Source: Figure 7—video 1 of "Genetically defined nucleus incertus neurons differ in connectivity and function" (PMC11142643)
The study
The authors made knock-in driver lines for two neighbouring neuron groups in the larval zebrafish hindbrain, marked by gsc2 or rln3a, and compare their connections, calcium activity and role in locomotion.

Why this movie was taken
It is an example recording from the test of how each group behaves around an aversive stimulus. A 7 dpf Tg(gsc2:QF2); Tg(QUAS:GCaMP7a) larva, paralysed with α-bungarotoxin and embedded in agarose, receives one mild electric shock (25 V, 200 ms). The gsc2 neurons express the calcium sensor GCaMP7a (shown in grey, brighter when calcium rises). Single panel, confocal time series with a 20x objective and 488 nm laser, acquired at 5.2 Hz and played 3x faster; many file frames appear duplicated. Text in the upper left corner marks the shock. No scale bar or clock is visible in the first and last frames; orientation is not stated for the movie (matching figure stills are dorsal, anterior up).

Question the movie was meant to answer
What is the calcium signal in gsc2 neurons before, during and after the shock, and does it change?

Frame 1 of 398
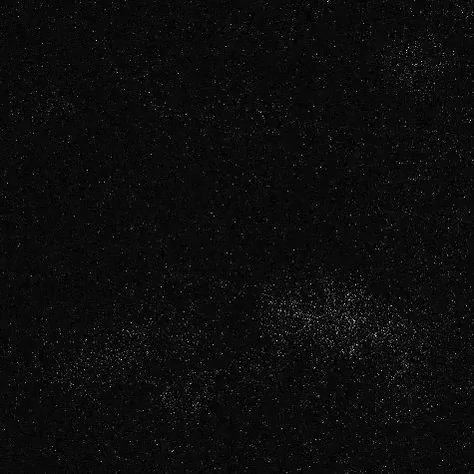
The gsc2 neurons of the nucleus incertus are seen before the shock, with no label on the frame, as a small hindbrain cluster on both sides of the probable midline. In rodents nucleus incertus neurons are mostly GABAergic and respond to stress and arousal signals (PMC8044989). In zebrafish the dorsal tegmental area that includes the nucleus incertus receives fibres from the dorsal interpeduncular nucleus, itself a habenular target (PMC12617395). Whether gsc2 neurons share these properties is not shown here.

When these neurons fire, calcium enters through voltage-gated channels and binds GCaMP7a, which brightens within a fraction of a second and dims over about a second or more. The signal therefore reports recent spiking indirectly and cannot resolve single spikes. α-Bungarotoxin blocks the muscle's acetylcholine receptors, so the larva cannot thrash, although its brain can still sense the shock and issue motor commands. The experiment asks whether this aversive input raises, lowers or leaves unchanged gsc2 activity.

At this moment GCaMP7a gives only diffuse, grainy patches, one stronger and others weaker across a dim gap. Individual somata cannot be resolved in one image. The unequal patches could reflect differing activity, but sensor expression or a tilted focal plane could do the same. Faint signal does not prove silence, because GCaMP is dim at low calcium.

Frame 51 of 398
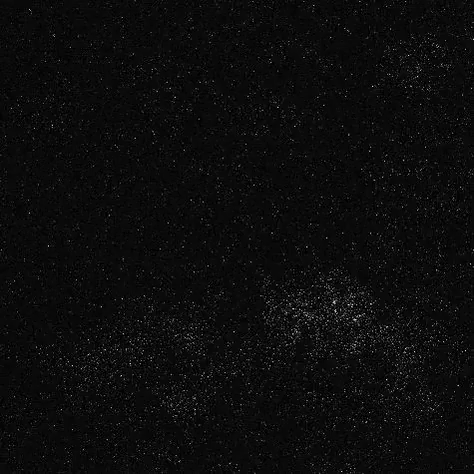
The gsc2 neurons hold a steady baseline before the shock: no label has appeared, and no group of cells shows a calcium rise that stands out from the frame-to-frame grain. The GCaMP7a signal keeps the same layout, stronger on one side of the presumed midline and weaker on the other. A few brighter specks in the stronger patch are no larger than photon noise at this light level.

The persistent asymmetry fits a fixed cause, such as uneven sensor expression or a tilted focal plane, better than a brief burst on one side, though sustained unequal firing remains possible. Steady signal also does not mean silence, because regular low-rate firing would hold calcium at a constant level, and sparse spikes could be lost in the noise. This stable stretch is the reference for judging any response to the shock.

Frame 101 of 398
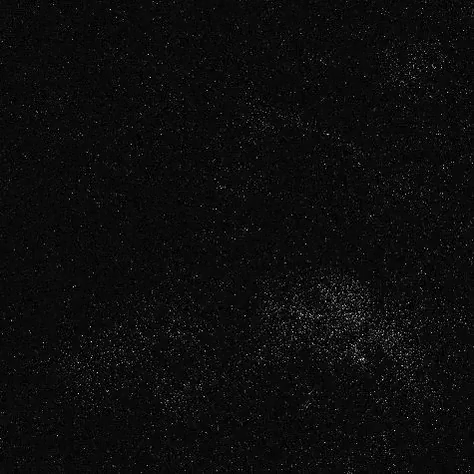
The gsc2 neurons are still at their pre-shock baseline: no label has appeared, and GCaMP7a in the main cluster keeps its layout and rough brightness, with the same side stronger. Without the shock, the population shows no synchronous burst, which would brighten many cells together and fade over a second or more.

Two weak local signals are worth following. A compact spot at the edge of the stronger patch jumps to more than twice its usual signal just before the current frame and is still bright in it. Two successive images make chance photon noise unlikely, and its size, much smaller than a soma, suggests a calcium rise in a fine process.

Away from the cluster, a faint patch and the thin streak beside it strengthen slightly over several seconds in the second half of this interval, and other dim background structures rise a little with them. A slow calcium rise in gsc2 neurites or neuropil is possible, but so is slight drift of that depth into focus. Neither signal changes the baseline against which the shock response will be judged.

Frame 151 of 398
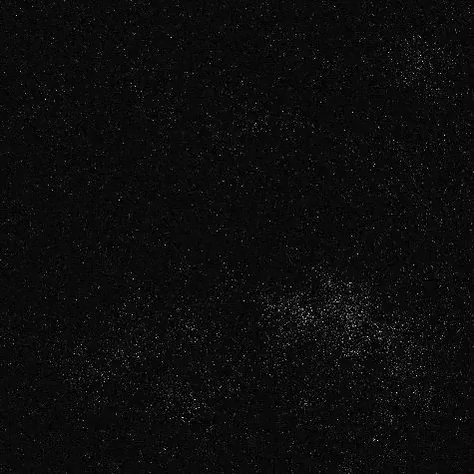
The gsc2 neurons remain at their pre-shock baseline: no shock label has appeared, and the cluster shows no coordinated GCaMP7a rise. The part of the stronger patch that looks thinner, on its side toward the outlying patch, has sagged by roughly a fifth since the last note. A slow fall in resting activity or slight drift in depth could both do this, and the other cells hold steady.

The compact spot at the edge of the stronger patch stays bright and then fades, lasting about 1.4 seconds in all. An abrupt rise followed by a slower decay is what a small spontaneous calcium transient in one process would look like, and photon noise would not persist this long.

The thin streak away from the cluster is weaker, while its faint patch falls back only part of the way. That is too slight and diffuse to assign to firing. Any spontaneous activity here is therefore local and weak, not shared by the population.

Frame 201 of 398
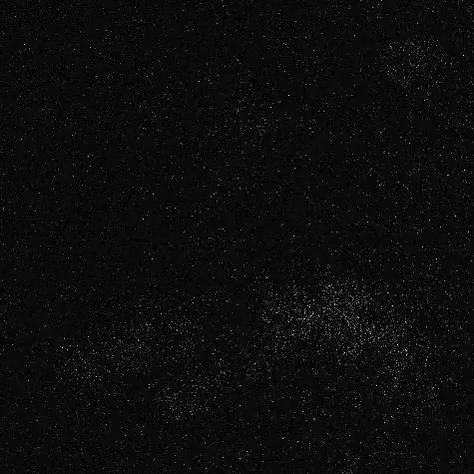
The gsc2 neurons show no shared calcium response while the shock label is on: GCaMP7a in both the stronger and weaker patches stays within its pre-shock flicker, and the layout holds without a jerk of the tissue. The label came on during this interval and has just gone.

The label lasts about 1.9 seconds, whereas the shock itself lasts only 0.2 seconds, so it brackets the stimulus and does not mark its exact moment. If the shock came early under the label, a strong synchronous burst should already have brightened many cells. If it came late, the neurons may not have had time to respond. Sparse spikes, a small fall in firing or a delayed response could also be hidden, so this stretch does not yet show whether the aversive input reaches these cells. The outlying patch is unchanged within its flicker.

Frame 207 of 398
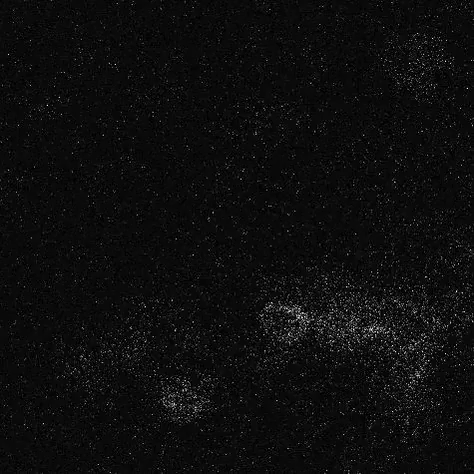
Many gsc2 neurons now respond together: GCaMP7a is flat until just before the current frame, then rises in one step on both sides of the presumed midline. The compact cell across the midline more than triples, and the round cell at the inner edge of the stronger patch, the band beside it and the outer tail of that patch about double. The outlying patch also rises slightly, while most of the weaker side barely changes. Such selectivity argues against a uniform change in illumination. Probably shock-evoked input depolarised a subset of neurons at the same time, and spiking let calcium in through voltage-gated channels.

The step comes about 0.6 seconds after the label ends and 2.5 seconds after it began. Because the label is much longer than the 0.2-second shock, the true latency cannot be read.

The signal's outline also changed, so part of the jump could be cells shifting into focus. α-Bungarotoxin blocks nerve-driven contraction, but a shock can excite muscle directly. A calcium transient should fade over a second or more even if the new layout stays.

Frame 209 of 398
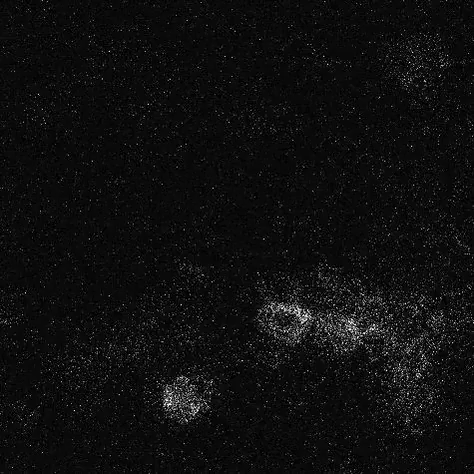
The responding gsc2 neurons are still building up calcium: GCaMP7a rises steeply in the round cell, in the band beside it and most of all in the compact cell across the presumed midline, which is now about eight times its pre-shock level. The outer tail of the stronger patch keeps climbing, and so does the outlying patch, now about double. The cells stay roughly in place while brightening. Most of the weaker side changes much less, so the response remains uneven.

The round cell now shows a bright rim around a darker centre, as expected if the sensor fills the cytoplasm and is largely excluded from the nucleus. The climb over successive images probably reflects a short train of spikes, with calcium entering faster than pumps clear it, plus the sensor's own lag in binding calcium. It therefore need not mean that firing is still accelerating. A small shift in depth is not excluded, and whether the signal now decays will be the next test.

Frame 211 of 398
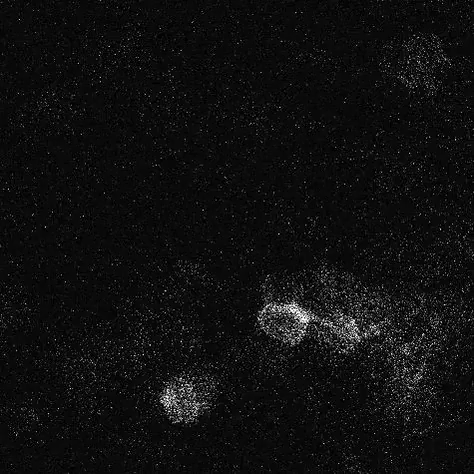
The responding gsc2 neurons are still gaining calcium, but at different speeds. GCaMP7a climbs further in the round cell, whose cytoplasmic rim is now brighter and almost continuous, and in part of the band, which resolves into a second cell body beside it. The compact cell across the presumed midline also rises, to nearly ten times its pre-shock level, but its gain is much smaller than in the previous image. The outer tail of the stronger patch is slowing too. This interval is one acquired image, about 0.2 seconds, so slowing of this kind fits a brief spike train seen through a slow sensor.

The round cell's rim is strongest where it tapers toward its neighbour. That taper is possibly the base of a neurite, where a thin, calcium-filled process would brighten readily, but it could equally be touching cells, and it does not show a synapse.

The outlying patch keeps strengthening and looks rounder. Its steady climb since the first step makes it probably a responding group of gsc2 cells with a slower rise, although a small focus change may sharpen its outline.

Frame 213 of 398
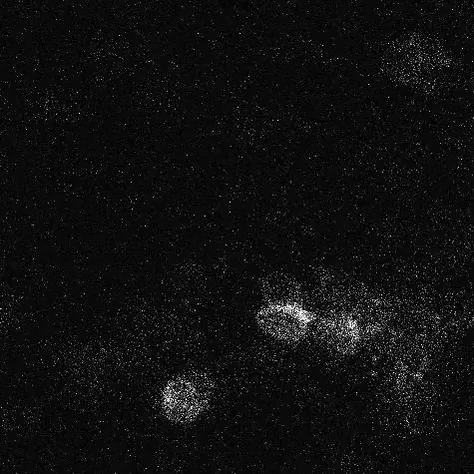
The responding gsc2 neurons are near the peak of their response, but not all at the same moment. GCaMP7a is almost level in the round cell, still edges up in its neighbour, and slips slightly in the compact cell across the presumed midline and in the outer tail of the stronger patch. In the peaking cells, entry and clearance of calcium are probably close to balance, although slow release of calcium by the sensor could hold the signal up briefly after spiking ends.

The round cell keeps its strong rim on the side facing its neighbour. The faint bridge between the two is less distinct, which weakens my suggestion that the taper is a neurite base.

The outlying patch continues to climb and is now about three times its pre-shock level. The response therefore reaches gsc2 cells outside the main cluster, with a slower time course there.

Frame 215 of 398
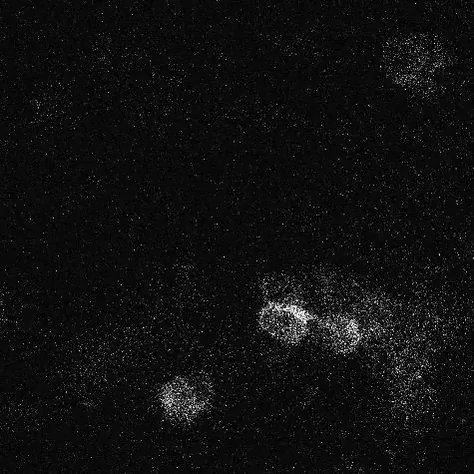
The responding gsc2 neurons are now splitting in phase: the round cell and its neighbour reach their highest GCaMP7a signal, about six and four to five times pre-shock, while the compact cell across the presumed midline loses a little for a second image and is about a tenth below its peak. That cell has probably begun to clear calcium first, as would happen if its firing stopped sooner or its pumps work faster.

The neighbour now stands out as a rounded soma with a brighter outer edge, and the round cell's pointed side again reaches toward it. A neurite base and touching cells both remain possible.

The outlying patch has gained further, to nearly four times its pre-shock level, and looks more like cell bodies than loose neuropil. It began to rise with the first step, so these are slow climbers and not late joiners. A slight focus change could sharpen its edge but would not easily explain so steady a rise; a later decay there would strengthen the calcium reading.

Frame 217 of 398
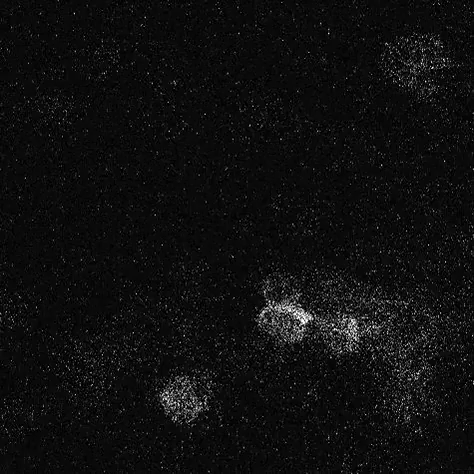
The responding gsc2 neurons have begun to clear calcium together. GCaMP7a falls by about a tenth in one image in the round cell, its neighbour and the compact cell across the presumed midline, about one second after the jump. That timing is compatible with a short spike train followed by pumps and exchangers removing calcium while the sensor releases it slowly.

The outlying patch does not join the fall and stays near its highest level, so the drop is not a general loss of light. The round cell's bright rim and pointed side recur in the same place, so the taper is probably real structure. A neurite base, a touching cell or a faint cell overlapping that edge would all fit, since weak signal sits just beside it.

Fine fibre fragments near the cluster have lost about half their contrast since the jump, so the tissue has probably moved slightly in depth. That shift may change which cells are sharp, but it does not explain signals several times above baseline that rise and fall at different times.

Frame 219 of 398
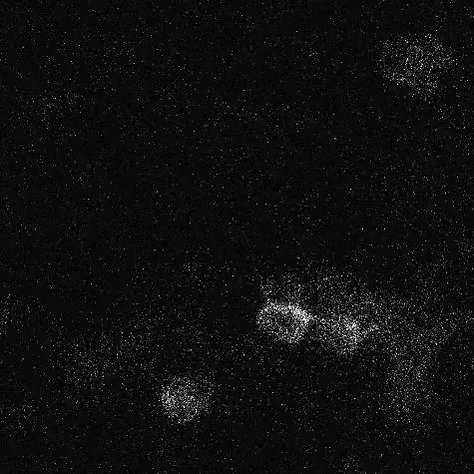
The responding gsc2 neurons keep clearing calcium, and the decline is now clear. GCaMP7a in the round cell and its neighbour is about a fifth below its peak, and the compact cell across the presumed midline, which peaked earlier, has lost nearly a third. A fall shared by separate cells is what pumps and exchangers would produce once entry slows, with the sensor's slow calcium release delaying it. The outlying patch does not dim, which argues against a brief drop in detected light.

The round cell keeps its place and its dark, probably nuclear, centre, which argues against it leaving focus. Its pointed side also persists, though less brightly. The neighbour's brightest part now lies nearer its middle, which is probably noise at this light level.

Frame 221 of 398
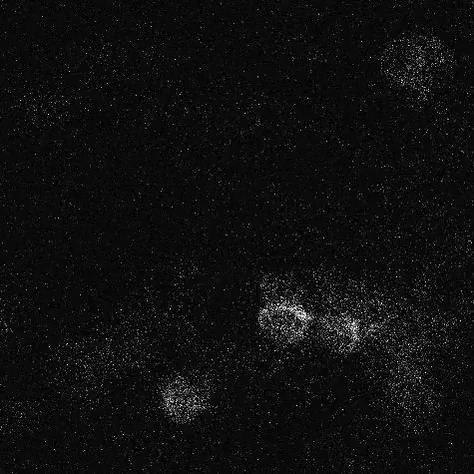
The responding gsc2 neurons continue to clear calcium, a little more slowly in this interval. GCaMP7a slips further in the round cell, most visibly away from its bright arc, and only slightly in its neighbour and in the compact cell across the presumed midline. All three stay well above their pre-shock level. Successive drops in the same direction fit firing that has slowed or stopped, with pumps and exchangers removing calcium while the sensor releases it slowly. The outlying patch stays on its plateau within flicker.

The neighbour again shows a bright curved outer rim, in the place seen at its peak, so that edge is probably cytoplasm beside a nucleus. The gap between this cell and the round one is darker, which favours two separate, adjacent cell bodies over a neurite joining them, although the gap is faint enough to vary with noise.

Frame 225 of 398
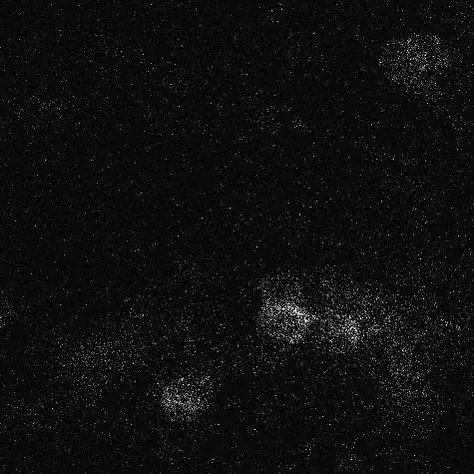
All the main responding gsc2 neurons are losing calcium together. GCaMP7a is now about a third or more below its peak in the round cell and its neighbour, and more than two fifths below in the compact cell across the presumed midline. The neighbour falls fastest in this interval, and its curved rim becomes weaker and more diffuse. All three stay well above their pre-shock level, as expected if firing has slowed and pumps are working against the sensor's slow calcium release, though some continued spiking could also hold the signal up.

The blurring of the rims could include a slight focus change, but the cells keep their positions. The round cell's pointed side again reaches toward its neighbour, so the dark gap is weak evidence for separate cells.

The outlying patch remains at its highest level while the others decline. Its cells are probably still firing, or clear calcium more slowly.

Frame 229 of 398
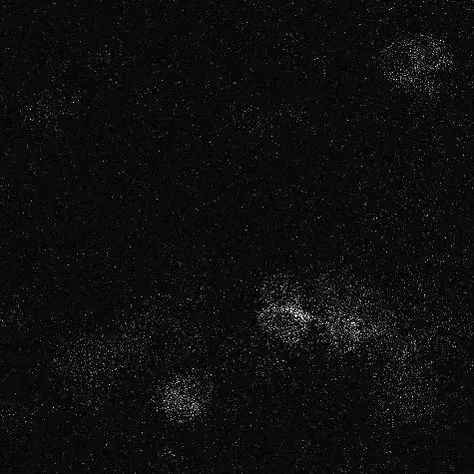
The responding gsc2 neurons have lost about half of their peak signal, roughly two seconds after the jump. GCaMP7a falls at similar rates in the round cell, its neighbour and the compact cell across the presumed midline. The round cell's body dims while a thin arc along its edge and taper stays bright. This fall fits pumps and exchangers removing calcium after firing slowed, seen through a slow sensor, so it does not require prolonged spiking. The outlying patch has only just begun to slip from its plateau, so a shared loss of light is unlikely.

The tissue is still slightly out of its pre-shock depth, as the fine fibre fragments near the cluster remain weak. The main cells nevertheless halve, so the decay is mostly calcium and not a return of focus.

The arc lies where the round cell meets a fainter, rounded patch, probably another soma. Cytoplasm of two touching cells could add up there, which now seems at least as likely as my neurite base.

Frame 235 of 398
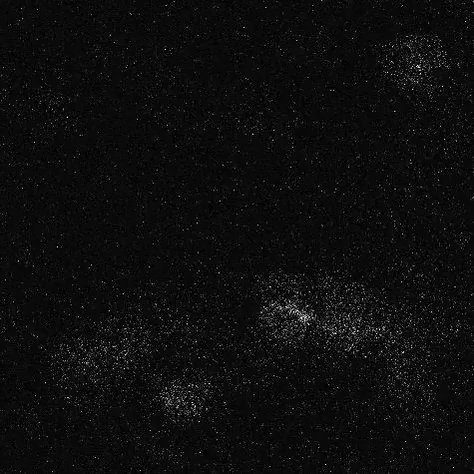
The responding gsc2 neurons keep clearing calcium on both sides of the presumed midline. GCaMP7a in the round cell, its neighbour and the compact cell has fallen well below half of its peak, and the outer tail of the stronger patch is already close to its pre-shock level. Roughly 2.7 seconds after the jump, this smooth fall fits pumps and exchangers removing calcium once firing has slowed, with the sensor's slow release adding delay.

The outlying patch now dims clearly. I had set a later decay there as the test of the calcium reading, so it is probably a genuine slow responder, peaking about a second or more after the compact cell.

The outer part of the weaker side behaves differently: it has climbed slowly since the jump and is now at least twice its pre-shock signal. It could be a slow calcium rise in deeper gsc2 cells or neuropil. However, the fine fibre fragments are still weak, so cells drifting into focus explain it about as well. Its rise excludes a general loss of light.

The round cell's taper stays brightest, as overlapping cytoplasm or a neurite base would, so its identity remains open.

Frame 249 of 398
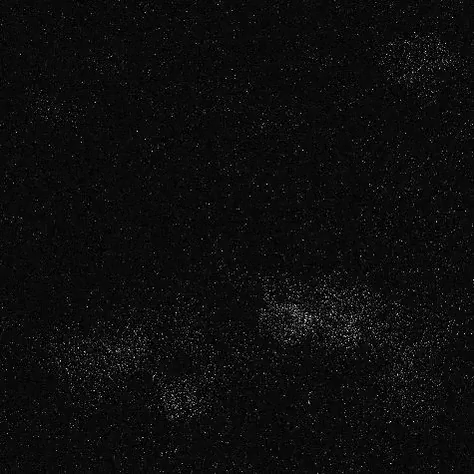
The responding gsc2 neurons are in the slow tail of their response. GCaMP7a in the round cell, its neighbour and the compact cell across the presumed midline has lost more than four fifths of its rise about four seconds after the jump. The compact cell is now a faint patch. The round cell is nearly level for part of the interval and then loses the sharp edge of its arc in the current frame, leaving a diffuse glow near the taper.

This fits pumps and exchangers lowering calcium after firing has slowed, with the sensor lagging behind. The cells fade in place while the tissue remains slightly displaced in depth, which meets my earlier test for a transient rather than a lasting focus shift. Whether they have reached baseline is unclear.

The outlying patch loses most of its rise too, so its response was slower but still transient. The outer part of the weaker side stays raised at about twice its pre-shock signal. Its different time course means that it is either a much slower response or tissue held in focus by the shift.

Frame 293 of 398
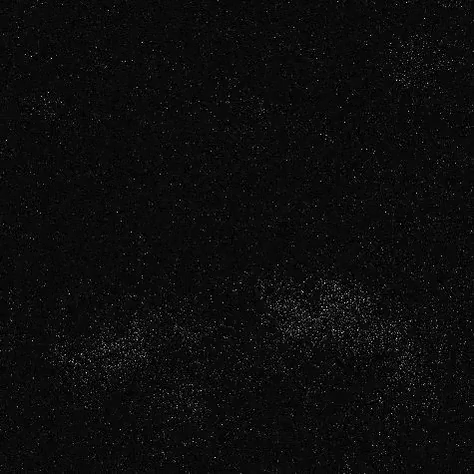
The gsc2 neurons finish their response: GCaMP7a in the round cell, its neighbour, the compact cell across the presumed midline and the outlying patch is back within about one unit of flicker of its pre-shock level, about eight seconds after the jump. Most of the fall was complete within four to five seconds. From its peak the signal in the main cells halved in little more than a second, so a short burst seen through calcium clearance and a slow sensor is enough to explain most of it, with weak continued firing possible in the tail.

The taper faded with the round cell, so its brightness depended largely on calcium, but this does not separate a neurite base from overlapping responding cells.

The fine fibres in the outer tail of the stronger patch become more distinct again, as expected if the tissue is settling back toward its earlier depth. Over the same period the outer part of the weaker side starts to lose its raised signal. This coincidence favours focus as part of its slow rise, although a very slow calcium decline is not excluded.

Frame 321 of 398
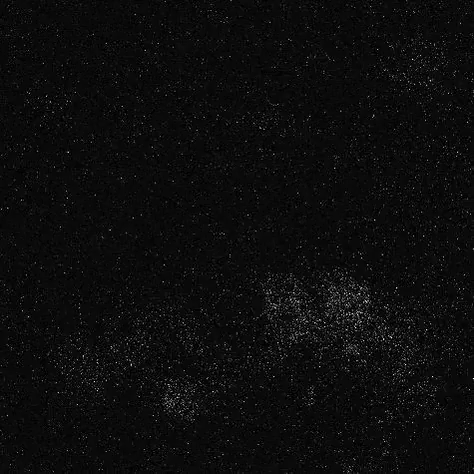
Some gsc2 neurons start a second calcium rise, about eleven seconds after the first jump, and no new shock label is visible. GCaMP7a in the compact cell across the presumed midline sits at its pre-shock level, then jumps in one step just before the current frame and holds. The rise is about a sixth of its first response. On the other side, a large soma flanking the neighbour, toward the outlying patch, brightens too. It had been creeping up for about a second before and then steps up with the compact cell. This soma responded little to the shock, so it should not be confused with the neighbour, which changes only slightly. The round cell and the soma adjoining its arc gain a little, and the outlying patch stays at baseline.

Cells on both sides brightening together suggests a shared input, perhaps spontaneous or part of prolonged arousal after the shock, but the movie does not show its source. The outer part of the weaker side has fallen nearly to its pre-shock level, and fine structure near the cluster is returning, so the tissue is still settling in depth. A true transient should persist and then decay in place.

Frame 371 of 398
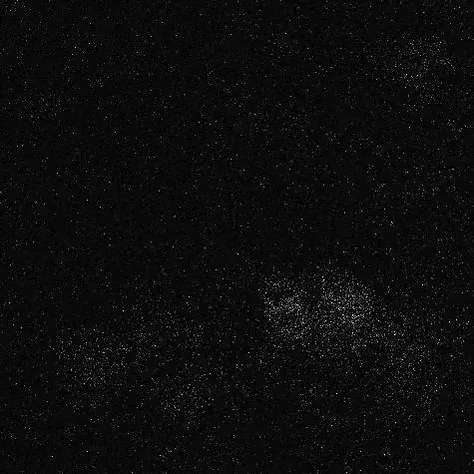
The compact gsc2 cell across the presumed midline completes a second calcium transient. Its GCaMP7a signal loses half of its rise in just under a second, fades in place and is back at baseline by about the middle of the interval, roughly 2.5 seconds after it began. This meets my test for a true transient and fits a short bout of spiking followed by calcium clearance and slow sensor release. With no new shock label, the bout was probably spontaneous or part of a lingering change in state after the shock.

The flanking soma on the other side peaks at about the same time and falls over a similar second, which supports a shared input. It settles above its pre-shock level instead of returning fully. The round cell behaves differently: it rises slowly to about the middle of the interval and then slips part of the way back, so it was not simply driven with them. Fine structure near the cluster is at its pre-shock contrast for much of this interval, which makes a large focus shift an unlikely cause. The outlying patch stays at baseline.

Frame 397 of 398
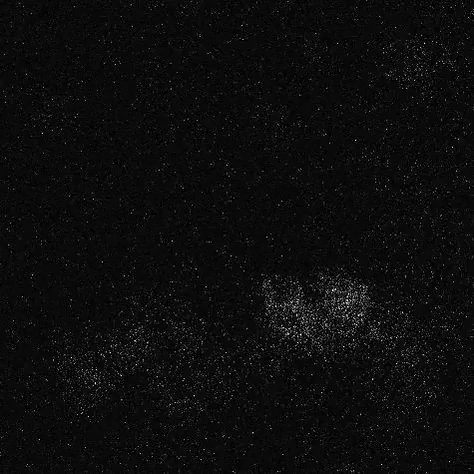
Part of the gsc2 cluster ends the recording with rising signal. GCaMP7a in the flanking soma climbs through the interval to about twice its pre-shock level. The round cell also nearly doubles, the soma adjoining its arc rises with them, and the neighbour gains little. The compact cell across the presumed midline, the outer tail and the outlying patch stay at baseline. The rise is a gradual ramp and not a jump, so it is no second copy of the shock response. Renewed firing in these neighbouring cells could cause it. The cluster has also moved slightly, and fine structure nearby has weakened again, so cells coming into focus could contribute.

Overall, the shock label was followed by a calcium rise in several gsc2 neurons on both sides of the presumed midline and in the outlying patch, which faded within about five seconds. A smaller late bout and this final ramp came without another shock. This fits aversive input exciting gsc2 neurons and perhaps a lingering change in state. One larva and one shock cannot show how reliable the response is, and the recording ends before the final rise resolves.

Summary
The gsc2 neurons of the nucleus incertus receive inputs that can drive spiking. Spikes let calcium in, and GCaMP7a reports it with a lag while pumps and exchangers clear it. Before the shock (frames 1–180) the neurons showed no shared burst, only one small local transient near frame 99, though low-rate firing could be hidden. The label was on in frames 181–200, about 1.9 s, and the signal stayed flat under it. At frame 207 (about 20 s), calcium jumped together in a round cell, its neighbour, the outer tail of their patch and a compact cell across the presumed midline, with a slower rise in an outlying patch. The main cells peaked four to ten times above their pre-shock signal at frames 211–215, lost about half of that by 229, and were near baseline by about 260 to 293. A short burst followed by calcium clearance and a slow sensor can explain most of this decay. The compact cell and a soma flanking the neighbour rose again at frame 319 (about 11 s after the jump), and the flanking and round cells were brightening again at the end. A small shift in depth accompanied the response and lasted until about frame 280. Cells that rose several-fold and decayed during that shift were mostly reporting calcium.

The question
Yes, the signal changes: it is low and steady before the shock, unchanged while the label is shown, rises soon after it in several gsc2 neurons, and then decays within about five seconds. Frames 1–180 show the baseline, 181–200 the label, 207–215 the rise and 217–260 the decay. The rise starts 0.6 s after the label ends and 2.5 s after it begins. The label outlasts the 0.2 s shock, so the true latency is unknown. In the matching rln3a recording, cells fluctuate spontaneously before the shock and show no rise beyond that range just after it, so the step is not a general effect of the shock on imaging. The movie answers the question for one larva and one shock; it cannot show reliability, and a sham trial would be needed to exclude coincidence. The compact cell and outlying patch return to baseline, but the round and flanking cells end about twice as bright as before the shock.

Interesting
1. The responding cells differ in timing. The compact cell and outer tail peak first (frame 211), the round cell and neighbour about 0.4 s later (215), and the outlying patch holds a plateau until about 227. All start together, so this could reflect longer firing or slower clearance in some cells. My confidence is moderate; voltage imaging alongside calcium would separate these.

2. The outer part of the weaker side climbs slowly from about frame 209, at least doubles by 235, and falls only after about 280. This could be a slow response of other gsc2 cells, but it coincides with the depth shift. My confidence that it is calcium is low; volumetric imaging with a calcium-independent red marker would decide.

3. The soma flanking the neighbour barely responds to the shock, yet shares the second bout with the compact cell and then ramps up at the end with the round cell. Different gsc2 neurons may carry the immediate response and a later state, but spontaneous activity and drift also fit. My confidence is low to moderate; many shock and sham trials with motion correction would show whether late bouts follow shocks.

